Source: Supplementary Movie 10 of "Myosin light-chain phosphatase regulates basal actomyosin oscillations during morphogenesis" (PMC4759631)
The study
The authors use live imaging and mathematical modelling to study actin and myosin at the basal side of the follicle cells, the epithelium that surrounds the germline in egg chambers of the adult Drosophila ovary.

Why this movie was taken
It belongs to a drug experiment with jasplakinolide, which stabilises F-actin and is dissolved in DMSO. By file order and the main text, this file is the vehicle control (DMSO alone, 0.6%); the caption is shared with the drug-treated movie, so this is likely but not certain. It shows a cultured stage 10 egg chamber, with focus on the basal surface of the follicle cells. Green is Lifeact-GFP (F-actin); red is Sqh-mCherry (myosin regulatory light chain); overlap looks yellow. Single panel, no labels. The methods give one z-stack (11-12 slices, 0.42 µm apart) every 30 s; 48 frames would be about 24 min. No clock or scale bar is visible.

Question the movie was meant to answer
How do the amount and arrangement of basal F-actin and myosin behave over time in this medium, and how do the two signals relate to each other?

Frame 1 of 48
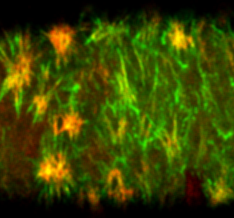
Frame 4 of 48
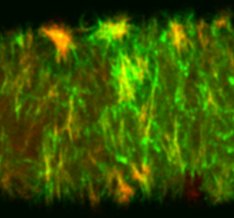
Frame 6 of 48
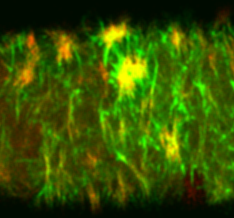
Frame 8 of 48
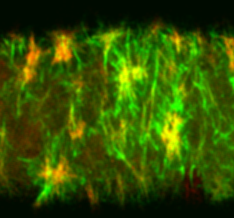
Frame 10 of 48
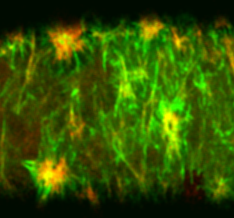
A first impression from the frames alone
Cells appear to keep their own pulse periods, about 4 min in one and nearer 6 min in others. Seen: the middle cell peaks about every 7-10 frames. The star next to the Lifeact-negative cell peaks near frames 12, 23-25, 35 and 48, so about every 11-13 frames. The Sqh-rich star on the other flank is strong near frames 1-3, 10-15, 22-26, 32-35 and 42-45. At the stated 30 s interval these are about 4 min and 5-6 min. Known: a mean period near 7 min is reported elsewhere. Inference: period may be a stable property of each cell, set by ROCK/phosphatase balance, adhesion, size or position, so a pooled period would hide separate clocks. Few cycles are available per cell.

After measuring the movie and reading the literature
Uneven pulse timing seen; private clocks unproven
In this 24-minute movie one follicle cell pulses faster than a flank cell, but there are too few pulses, and too much variation within a cell, to show that each cell keeps its own rhythm, and two other movies give no such sign.

What cannot be settled first: the claim needs segmented cells followed for many cycles, with ROCK or phosphatase level, area and position. This file has no membrane marker and 2-5 pulses per cell, so the cause is untested, and even stability is weakly testable.

Basal actin and myosin gather into stars and disperse every few minutes. Of the three named cells, two behave as described. The middle cell has intervals of 7, 8, 9, 9 frames; the star beside the Lifeact-negative cell 12 and 11. The third, the Sqh-rich star, has 12, 7 and 11, which spans both proposed clocks. The middle-versus-flank difference gives exact p 0.067 with one flank star and 0.095 with both. A run as even as the middle cell's arises in 10% of random draws from the pooled intervals, so one such cell among 13 sites is not surprising.

I then fitted a model that uses every site and its unfinished last interval. It goes partly against my reading. In this movie 3 of 8 settings favour a difference between sites (p 0.016-0.024) and 5 of 8 do not (0.07-0.17). The positives come at strict thresholds, where weak pulses are dropped and intervals merge, so they may reflect pulse strength rather than rhythm. In Movies 2 and 4 the count is 0 of 8 settings, although their noise is high and a modest effect could be missed; the simpler F test touched p 0.02-0.05 at one threshold in each. Persistence, which a clock needs, is absent in all three: first against last interval rho 0.09 (13 sites) and -0.05 (16 sites), and Movie 4's halves -0.29 (11 sites). Three Movie 4 sites nevertheless stay at 7-11 frames for 6-8 intervals.

My earlier test restricted to sites with three or more intervals excluded slow cells and is withdrawn as main evidence.

The source paper pools intervals of about 4-10 min (Figs 4c, 5d). Its single DMSO-control cell, Fig 7d, ranges by my reading from about 3.3 to 6.8 min, and its simulated oscillator is uneven. Later work shows that altering ROCK or phosphatase activity changes the period (PMC5865161), so cell-specific periods are plausible.

Seen: uneven spacing, already in the source paper's pooled plots and single trace. Inferred (about 65%): few samples of irregular pulses. Remaining (about 20%): lasting differences between cells. Minute values depend on an unverified frame interval.

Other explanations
1. Stable cell-owned periods. For: 3 of 8 main-movie settings, near-significant middle-versus-flank difference (p 0.067). Against: depends on threshold, 0 of 8 in Movies 2 and 4, no persistence. Those two movies have large fitted within-site noise (0.40-0.80), so a modest effect could be missed. About 20%.
2. ROI and detection effects: weak pulses missed on the dimmer flank lengthen intervals; foci move within a cell; neighbours merge. For: positives appear at strict thresholds; the middle cell and the site above pulse nearly together (r 0.65 at 0-1 frame lag), so they may be merged or coupled. Against: middle-cell pulses survive 3 of 5 sub-ROIs fully. It probably contributes widely; about 10% as main cause.
3. Bleaching, drift or focus: normalised pulses remain, and neighbouring sites peak at different frames, against a global focus change. Red-green agreement (r 0.84-0.96) cannot by itself exclude local focus. 5% or less.

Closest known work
Nearest: PMC4759631 (source, opened): same cells, pooled interval spread and irregular single traces; no per-cell clock test. PMC5865161 (opened, passages): ROCK/phosphatase oscillator, period about 7 min; changing ROCK or MBS activity shifts amplitude and period. This supplies a possible mechanism, but the passages do not partition natural variance. PMC5399299 (opened, passages): integrin and ROCK changes in mosaic cells alter period. PMC11001887 (opened, passages): intervals between adjacent peaks, autocorrelation used because it averages out irregularities. PMC4656187 (abstract only). The 2010 report was not found. Left as new: only the untested question of how much variance lies between cells.

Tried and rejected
Corrected here: my earlier test on sites with 3 or more intervals (share 0-0.05, p 0.28-0.69) is biased toward the null, because in 48 frames it drops slow sites, including the flank star; I no longer rest on it. The earlier power figures (0.57 for a 20% spread in 48 frames; 0.98 in 85) assumed 30% noise and sites with 2 or more intervals, so they are optimistic for Movie 4. For 13 hand ROIs, the all-site model has power 0.75 (20% spread) and 0.95 (35%), from 20 simulations each. In the F test on the main movie with sites of 2 or more intervals, permutation p ranged 0.001-0.50 by threshold. A check stopped before Movies 2 and 4, so a check used a grid fit instead. Missing and not possible here: membrane segmentation, hour-long traces, ROCK/MYPT levels.

